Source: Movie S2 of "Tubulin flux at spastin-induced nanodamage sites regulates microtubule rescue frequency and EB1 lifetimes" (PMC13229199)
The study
The authors use purified proteins, and in other experiments cultured cells, to examine how spastin acts on microtubules and how soluble tubulin and its bound nucleotide (GTP or GDP) affect this.

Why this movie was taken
It is the 12 µM GTP-tubulin condition of a cell-free comparison of GTP- and GDP-tubulin. GDP-microtubule extensions were grown from GMPCPP seeds and capped with GMPCPP-tubulin to suppress end dynamics. Fluorescent soluble tubulin was perfused first, then the same tubulin with 10 nM spastin. Imaging is by TIRF microscopy. Left panel: GDP-microtubule extensions (greyscale). Middle: the soluble GTP-tubulin channel (greyscale). Right: merge, extensions magenta, soluble tubulin cyan. Yellow arrowheads are the authors' annotations. Seeds and caps are not labelled in the frames. Scale bar 10 µm. The first frame has no printed clock; the last reads 60.0 s. The frame at which spastin enters is not stated.

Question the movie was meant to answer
What happens to the microtubules and to the soluble GTP-tubulin signal before and after spastin is added, and where?

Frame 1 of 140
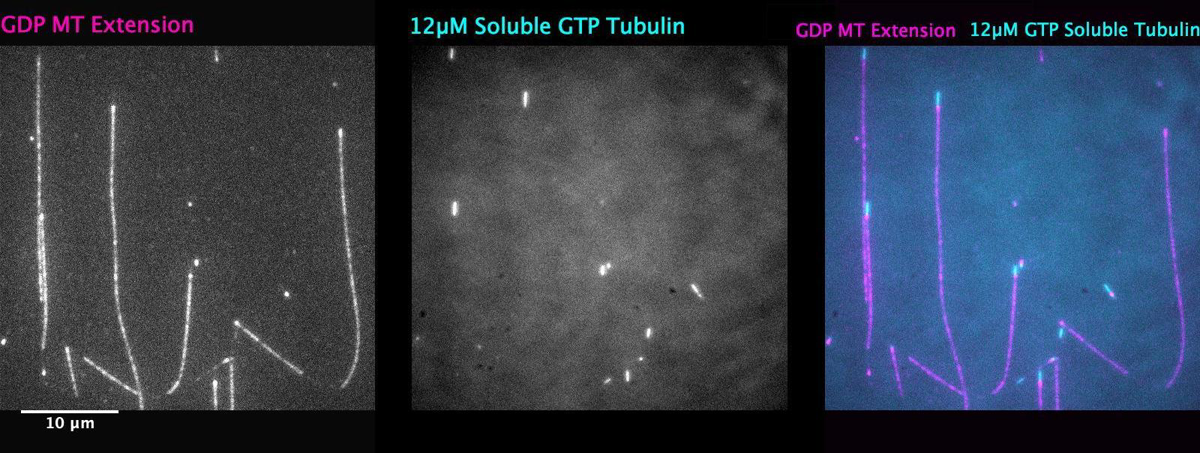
The microtubules are intact GDP-tubulin lattices bathed in soluble GTP-tubulin, with no sign of severing yet. Each is a hollow tube of αβ-tubulin dimers; a GDP lattice is held together by its neighbours but depolymerises quickly if an end is exposed, so the GMPCPP seed and cap, which hydrolyse nucleotide very slowly, keep the ends stable. Any loss within the shaft can then be attributed to the enzyme rather than to ordinary catastrophe.

Spastin is a AAA ATPase that, from other work, assembles into hexamers, grips tubulin's C-terminal tails and pulls dimers out of the wall. Soluble tubulin can refill such gaps, so the outcome should depend on the balance of extraction and repair. This experiment asks how 12 µM GTP-tubulin shifts that balance.

Here the extensions run as continuous filaments, some over 20 µm long, without clear breaks. Soluble tubulin gives mostly a diffuse haze of unbound dimers, and the shafts show no obvious incorporation. Its channel is bright only in short segments, several abutting extension ends. These could be new polymer grown from GTP-tubulin, or caps or seeds that fluoresce in this channel; one frame cannot decide. Spastin has probably not entered, though the frame does not mark its arrival.

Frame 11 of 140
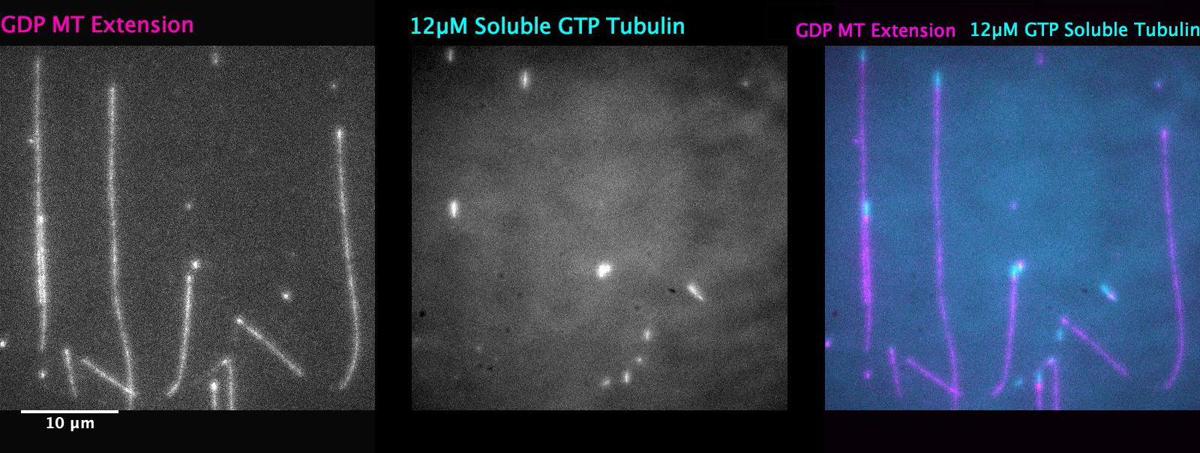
The GDP lattices stay intact and take up no measurable soluble tubulin along their shafts, so neither extraction nor repair is detectable yet. The bright segments at extension ends do not visibly lengthen, but this does not rule out polymer growing from GTP-tubulin: at a typical 1–2 µm/min, several seconds would add less than the microscope resolves. GTP-tubulin probably contributes to them, because the study's GDP-tubulin movies show no such segments in the soluble-tubulin channel. A short rod bright only in that channel settles briefly and then leaves, probably a loose microtubule fragment drifting by.

Late in the interval, one long microtubule slides about 2 µm along its axis. Its bright end segment and the speckle pattern of its shaft advance by the same distance, so an intact, loosely anchored filament is translocating, not growing, and the segment is physically joined to the shaft. The slide coincides with a loss of focus, suggesting that fluid exchange disturbed the chamber. No severing accompanies it, although the blur could hide small lattice gaps.

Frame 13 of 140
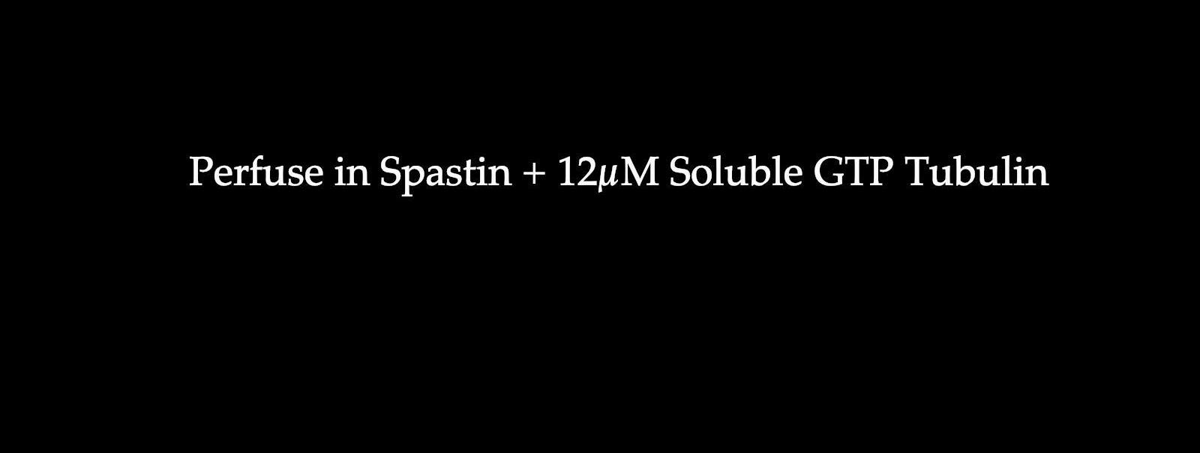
The GDP lattices finish the spastin-free phase intact. Nearly back in focus just before the title card, the extensions run without visible gaps and carry no detectable soluble tubulin along their shafts, so blur was not hiding breaks large enough to resolve. The card announces perfusion of spastin with the same 12 µM GTP-tubulin, so the slide and loss of focus came before the enzyme and cannot be its effect.

This sets a useful baseline. GTP-tubulin alone neither damages these shafts nor visibly enters them over this short period, probably because a closed wall offers few vacant sites. The bright end segments keep their length within the resolution available, which leaves open whether they are labelled caps or newly grown polymer. Because the tubulin concentration is held constant, new shaft gaps or internal tubulin patches appearing after the card would point to spastin opening the lattice. The card itself shows no microtubules, so their first response remains unseen.

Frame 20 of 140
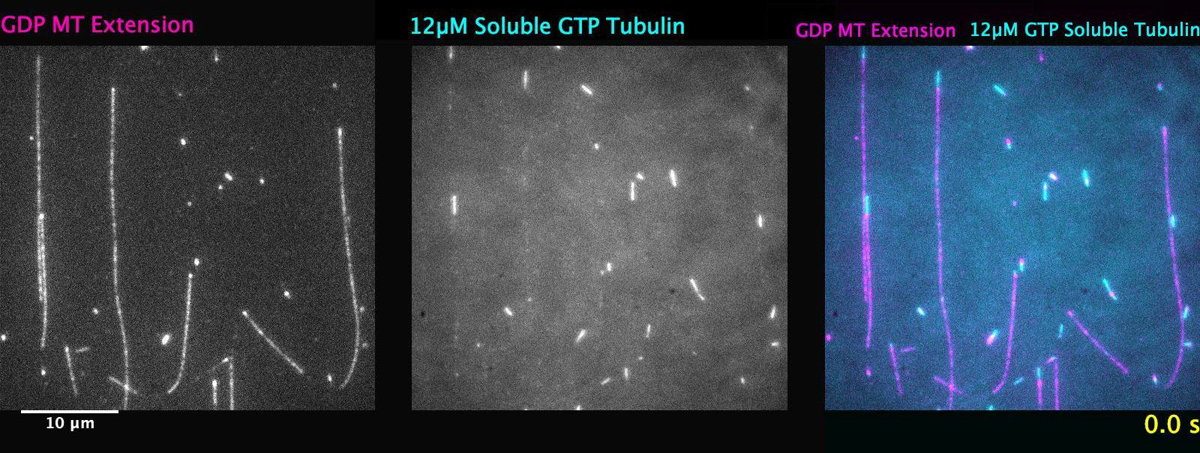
The GDP lattices enter the spastin phase without a resolved break, but early exchange may already be under way. At 0.0 s on the clock the long extensions remain connected, although one spot on the long microtubule is clearly dimmer than its surroundings. Several shafts now carry weak soluble tubulin, about 5–9 grey levels above their flanks against about 0–1 before the card, although the extension label is no brighter and bleed-through therefore cannot explain it. From other work, spastin assembles into hexamers on microtubules and pulls tubulin out by its tails (PMC9294387); a hole the size of the optical blur would span hundreds of dimers, so small losses stay hidden.

The perfusion has also delivered roughly 15 short rods bright in soluble tubulin, several carrying a small spot of extension label. They are probably labelled seeds or fragments bearing GTP-tubulin polymer. One has docked part-way along the rightmost filament, while the bright segment in the doubled microtubule was there before. Neither is evidence of spastin-driven repair.

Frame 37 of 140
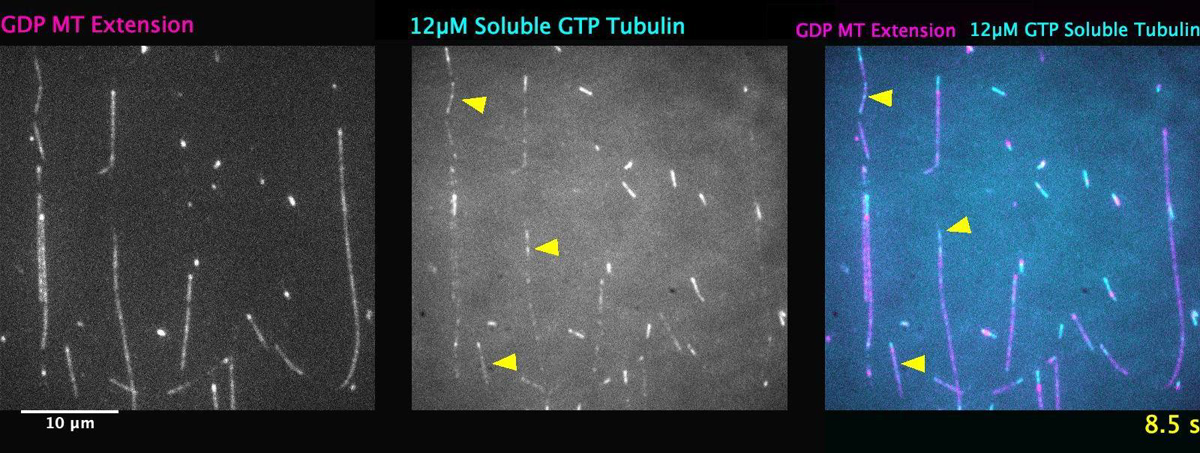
Spastin is now opening the GDP lattices, and soluble GTP-tubulin enters or binds at many places along the shafts. The long microtubule parts first, at about 1.0 s, where its label was already dim. Discrete tubulin puncta stand out afterwards, around 3.0–4.5 s, then persist and multiply. Severing therefore does not wait for visible repair. Persistence at fixed sites favours incorporation into holes left by extracted dimers, though tubulin held on the surface by spastin remains possible.

Other shafts show the opposite order: an oblique one gathers puncta by 3.0–4.0 s, kinks and parts at about 5.5 s. The short microtubule's curved lower end has swung off by 7.0 s, and the leftmost kinks at 6.5–7.0 s before breaking up, suggesting its wall softened. The rightmost filament stays whole.

In the long microtubule, the lower end first retreats at about 0.4 µm/s, opening about 1 µm by 3.0 s and 1.8 µm by 5.0 s, a pace fitting depolymerisation of bare GDP lattice. It then bends and abruptly loses its tip, so the gap reaches about 6 µm by 8.5 s, where the lower end sits at a tubulin-rich patch.

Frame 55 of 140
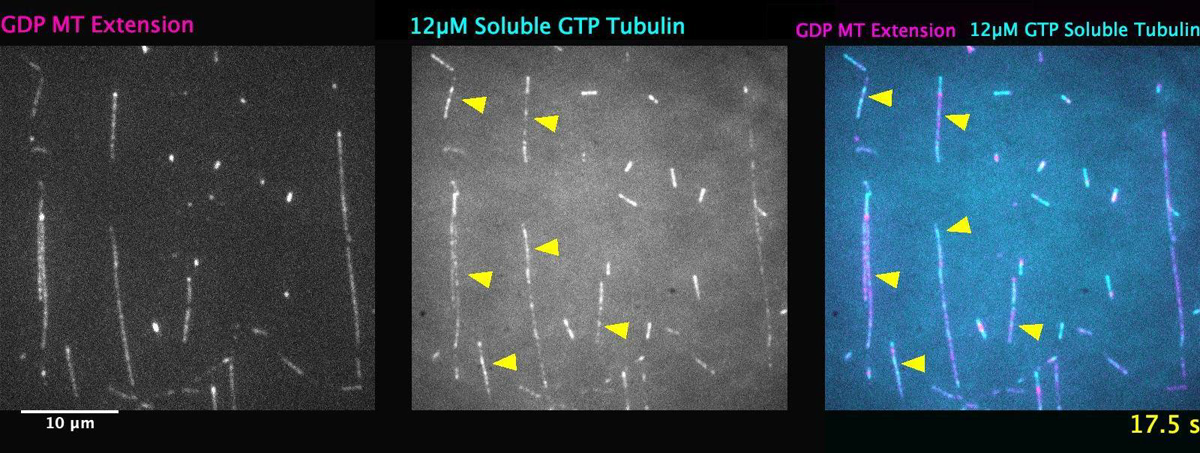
Spastin now drives extensive exchange in the GDP lattices: shaft-bound GTP-tubulin rises two- to threefold on the long and short microtubules, and puncta become brighter, longer stretches by 17.5 s, while the haze rises only about a tenth. This favours stable incorporation into spastin-made holes, though surface-held tubulin is not excluded. The short microtubule shows the exchange best: over about 0.5 µm its extension label has fallen by roughly four-fifths, yet the shaft stays straight as soluble tubulin accumulates in and beside the notch, probably bridging it.

The broken long microtubule's lower piece now hardly retreats over 9 s while its tubulin-rich end brightens; the upper piece loses its bent tip, then ends at a tubulin-rich region. Newly added GTP-tubulin probably stabilises these ends, although spastin itself can slow shrinkage (PMC9294387).

Severing continues alongside. The leftmost microtubule's fragments swing apart, and the short one loses about 3 µm from its lower end. The rightmost filament breaks at two places near its bend at 16.5 s, leaving a rod of about 1.7 µm in line and another lying crosswise. The doubled microtubule gains tubulin yet stays connected.

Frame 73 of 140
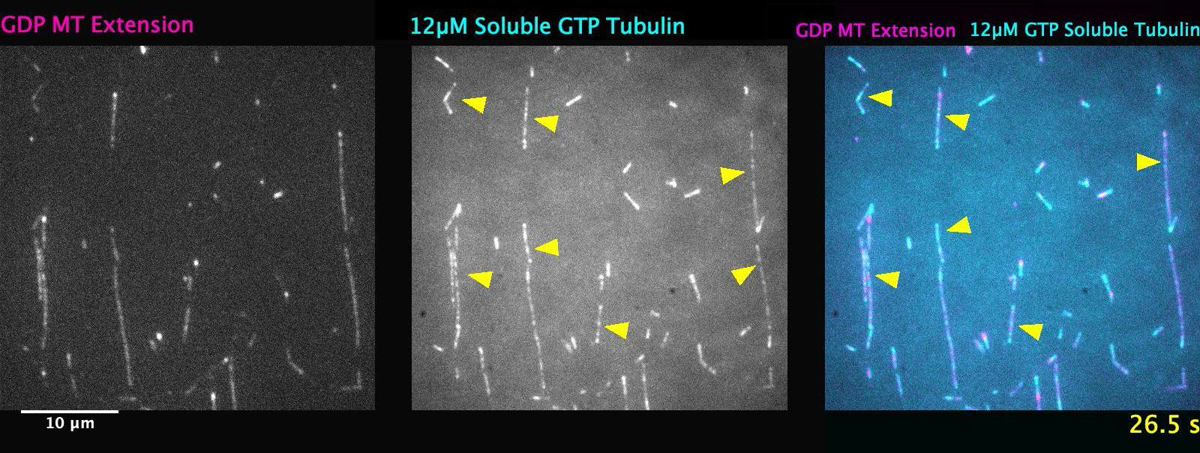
Extraction is outpacing repair in more places, although the shafts continue to take up soluble GTP-tubulin. The short microtubule shows the sequence: at the notch already depleted of extension label, a tubulin-rich stretch kinks at 22.0 s and a clear gap lies below its tilted upper part by 23.0 s. Patched walls can therefore still fail, probably because spastin keeps removing dimers next to or within the new tubulin. A tubulin-rich fragment at upper left also folds sharply, consistent with a partly cut wall acting as a hinge.

End structures are not immune. The bright end segment of the long microtubule's upper piece bends at 23.0 s, detaches at about 25.0 s and drifts off, yet the end it leaves does not retreat by 26.5 s. A loose rod also divides in two by 22 s.

The long microtubule's lower piece keeps its tubulin-rich end in place but begins to kink just below it around 23.5 s, while the upper piece's broken end loses another 1 µm or so. The rightmost filament gains puncta and opens mid-shaft by about 21 s, leaving a gap near 1.6 µm. The doubled bundle separates into strands and bends at its top.

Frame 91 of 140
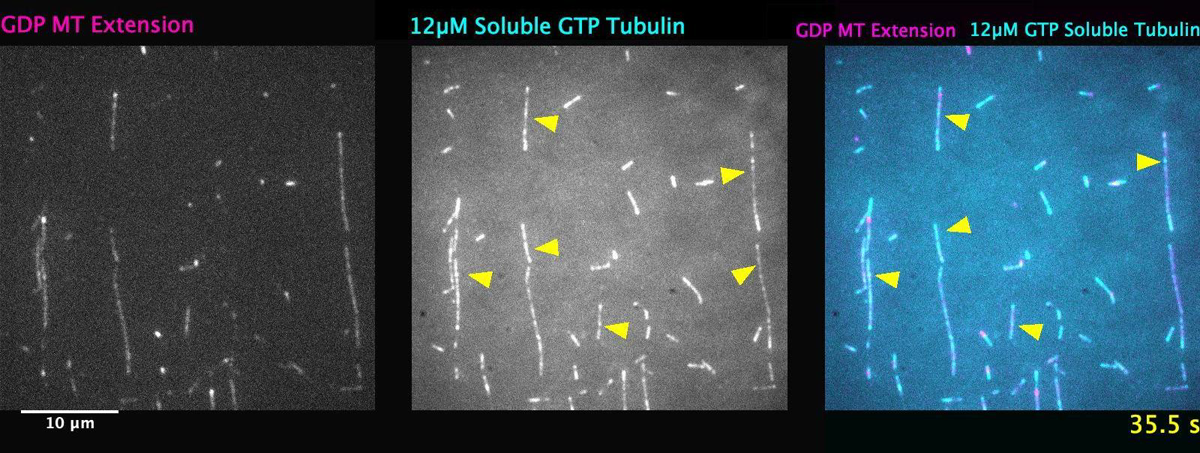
Spastin keeps cutting the lattices, but the ends it creates mostly hold while soluble GTP-tubulin fills more of the shafts. The long microtubule's lower piece shows both: its tubulin-rich top becomes nearly continuous, while the kink just below sharpens and a narrow gap appears by about 31 s. Spastin probably cut through weaker wall beside the repaired stretch. Neither side of this gap visibly retreats by 35.5 s, although the piece's far tip drops by about 1.2 µm in one step near 29 s. The upper partner has stopped shortening at both its broken end and the end that lost its bright segment. The same microtubule retreated by 0.4 µm/s when first cut, so incorporated GTP-tubulin is probably acting as a local cap, perhaps with help from bound spastin.

Weakened joints also fail. The folded fragment at upper left comes apart into two rods, supporting the partly cut hinge. The short microtubule's upper fragment swings almost crosswise, while its lower fragment stays put. In the doubled bundle, one strand breaks up and splays outward as its neighbour brightens. The rightmost filament gains longer tubulin patches, and its parts remain aligned despite the mid-shaft opening.

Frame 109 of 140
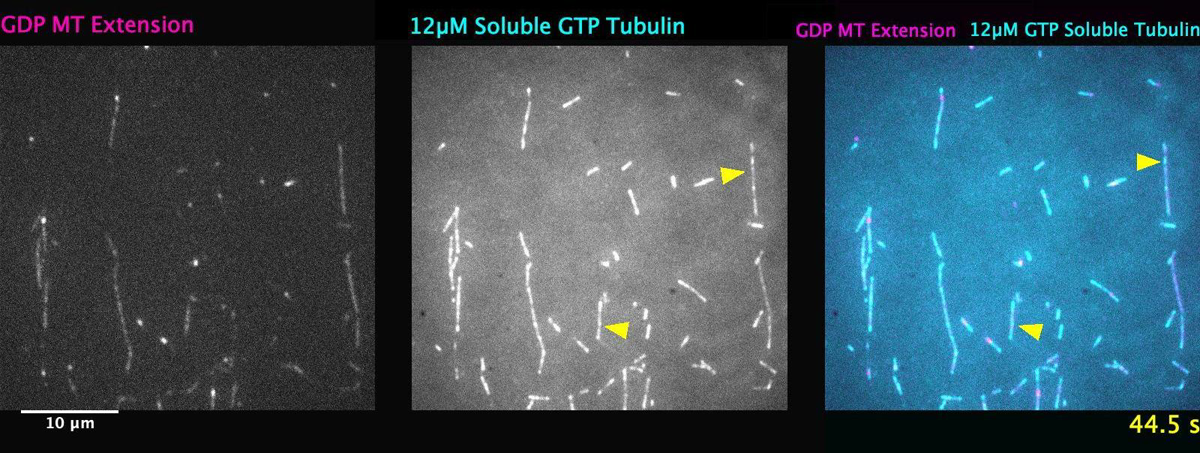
Spastin is now turning damaged shafts into separate, mostly persistent pieces, while soluble GTP-tubulin stays in the remaining walls. In the rightmost filament, already open mid-shaft, the upper piece is cut again: its tubulin-rich lower end swings out at 38.5 s, widening the gap in the extension to about 4 µm by 44.5 s with a short rod lying crosswise inside it. That rod carries some extension label, and probably also the loose rod that had docked there. The upper piece's other tip bends from 39.5 s and is gone by 43.5 s.

Tubulin-rich pieces remain cuttable: the short microtubule's crosswise fragment folds at 37 s and divides by about 38 s. In the doubled bundle, one strand bows sideways near 40 s, then its lower part stands free and straight, suggesting that a last connection released.

The long microtubule's pieces tilt and kink at weak joints but scarcely shorten, further supporting local stabilisation. Polymer also forms here: a free rod near the middle of the field, with a spot of extension label at one end, has grown from about 2.1 to 3.1 µm since 0 s, roughly 1.4 µm/min. Counting rods would therefore not measure severing.

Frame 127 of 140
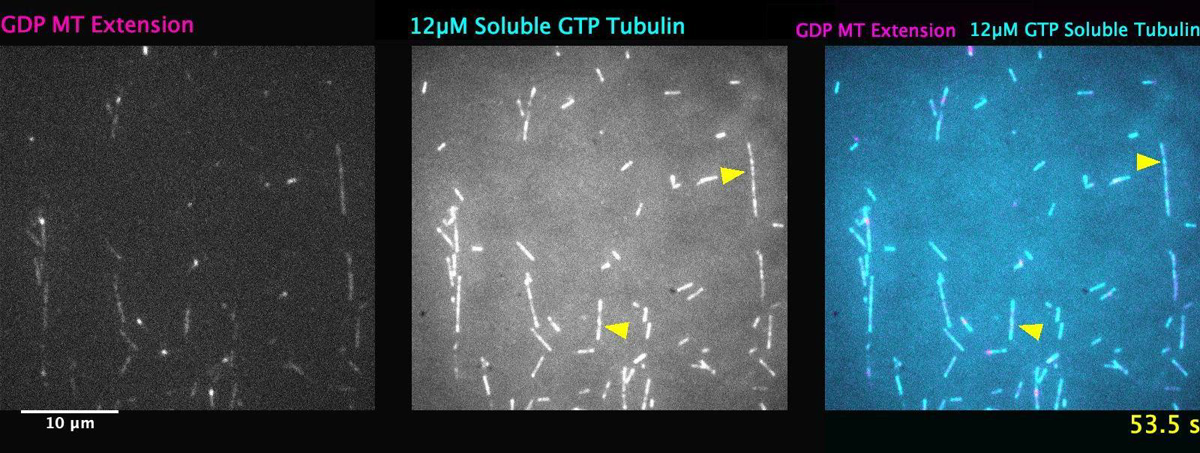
Spastin is now dismantling repaired microtubules mainly at hinge-like weak points, while the walls between them survive. In the long microtubule's lower piece, the upper joint opens and a second bend forms part-way down around 49–50 s. The already bent tail then folds further, and by 53.5 s the shaft lies as several tilted rods whose combined length is little reduced. Loss of a few dimers around a site probably makes the wall flexible before its last protofilaments part. Little end loss follows, again fitting local stabilisation by incorporated GTP-tubulin.

Its upper partner, stable since the mid-20s of seconds, splays into a branched shape, clear at 47.5 s when focus returns, so stabilised ends do not protect the shaft. A loose tubulin-rich rod bends at 45.5 s, folds, and lies as two parallel rods by 49.5 s.

Outcomes remain uneven: the rightmost filament's upper piece stays whole with denser tubulin, whereas its lower piece breaks at about 50.5 s. The short microtubule's lower fragment keeps its length; a small loose rod only touches its top around 48.5–50.5 s and leaves, which shows how fragments can be briefly captured. The doubled bundle sheds more rods.

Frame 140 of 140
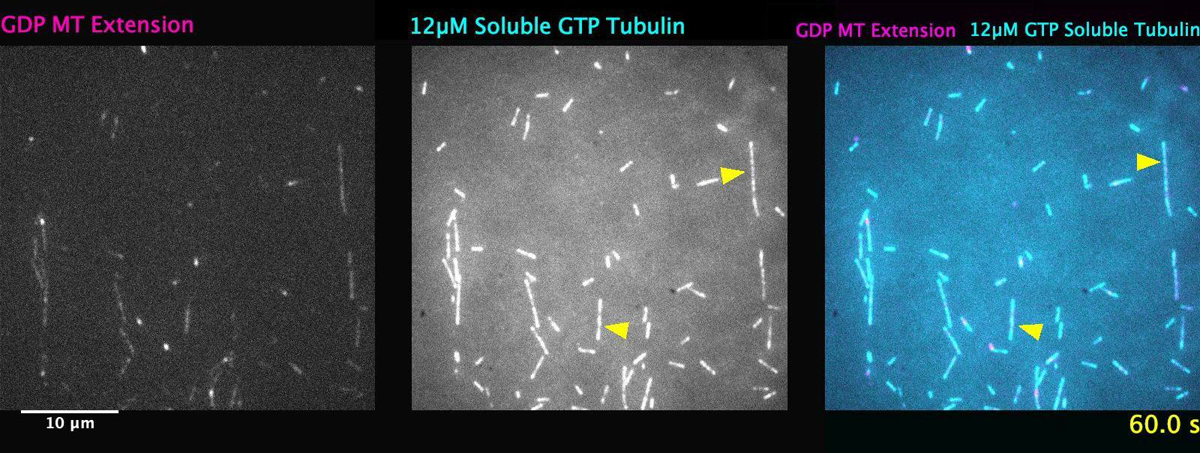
At 60 s, spastin has left a population of tubulin-patched pieces, with cutting still under way. In the long microtubule's lower piece, a rod of about 1–2 µm at its top joint tilts away at 59.0 s, yet the shaft below keeps its length. The branched upper partner stands as separate rods by about 56 s, and its topmost rod turns crosswise by 59.0 s, so its splaying probably came before final separation. The doubled bundle also opens into more distinct rods. One short rod settles beside another pair at 54.5 s and shifts before holding position, again suggesting recapture of a loose fragment.

Repair and survival coexist with this: the rightmost filament's upper piece and the short microtubule's lower fragment remain whole, carrying both original GDP-tubulin and incorporated patches.

Across the movie, GTP-tubulin is detected on the shafts only after spastin is perfused. It probably fills extraction sites and slows end loss, but does not prevent severing. In the study's matching GDP-tubulin movie, shafts gain only sparse puncta and almost all detectable polymer is gone by 60 s, so bound GTP probably matters for survival; a washout would better exclude surface-held tubulin.

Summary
GMPCPP seeds and caps protect the ends of the GDP-microtubules, so shaft loss can be linked to spastin. In 12 µM GTP-tubulin alone, the lattices stay intact and take up no measurable tubulin. At 0.0 s on the spastin clock they show no resolved break but already carry weak tubulin signal. From other work, spastin hexamers pull on tubulin tails and extract dimers (PMC9294387). Here, the long microtubule breaks first, at about 1.0 s; discrete GTP-tubulin puncta stand out by 3.0–4.5 s and grow into longer stretches by 17.5 s. Cutting and refilling therefore run in parallel, and the order differs between shafts.

Repair does not stop severing. Shafts bend, kink and separate through 60 s, including tubulin-rich pieces, and the long microtubule even loses its bright end segment at about 25 s. Its first cut end retreats at about 0.4 µm/s and the gap reaches about 6 µm by 8.5 s, yet the lower end then hardly moves as tubulin accumulates there. Incorporated GTP-tubulin probably stabilises such ends. By 60 s, many tubulin-rich pieces persist, while original GDP-lattice signal has fallen through loss, exchange, bleaching or some combination.

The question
The movie largely answers what happens and where. Before spastin, microtubules remain whole and soluble GTP-tubulin stays mostly diffuse, apart from bright end segments and loose rods (frames 1–13). After spastin, GTP-tubulin accumulates at scattered shaft sites and near newly made ends, while the same microtubules break at several places (frames 37 and 55). Later, patches lengthen and fragments persist while cutting continues (frames 109 and 140). In the matching 12 µM GDP-tubulin movie, incorporation is sparse and about 90% of detectable polymer length is gone by 60 s, against about a quarter here, although delivered rods and bleaching affect both figures. GTP therefore probably favours refilling and survival. True lattice incorporation is likely, but surface-held tubulin is not excluded, and spastin dependence still needs a time-matched, spastin-free control.

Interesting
1. Hinges before separation. Shafts often kink or fold before parting, as in the long microtubule at 49.0–53.5 s. A few remaining protofilaments may hold the pieces, perhaps beside repaired stretches. I am confident of the bending, less so of its location at patch borders. Electron microscopy of fixed time points, with patch mapping, could test this.

2. Lasting GDP-lattice fragments. Several ends hold for many seconds where tubulin accumulated, including the end exposed when the long microtubule lost its bright segment, suggesting that patches act as local caps. Confidence is moderate, because spastin itself can slow shrinkage (PMC9294387). Laser-cutting within and outside patches after spastin washout would separate these effects.

3. Rods dominated by soluble tubulin. About 15 rods arrive with the spastin perfusion, and later ones include severed pieces. At least some are growing: one with a spot of extension label lengthens from about 2.1 to 3.2 µm over 48 s, roughly 1.4 µm/min. Polymer therefore elongates from GTP-tubulin while spastin cuts. Whether the starting spots are seeds or fragments is uncertain. Differently labelled seeds, caps and soluble tubulin, plus a chamber without microtubules, could distinguish them.

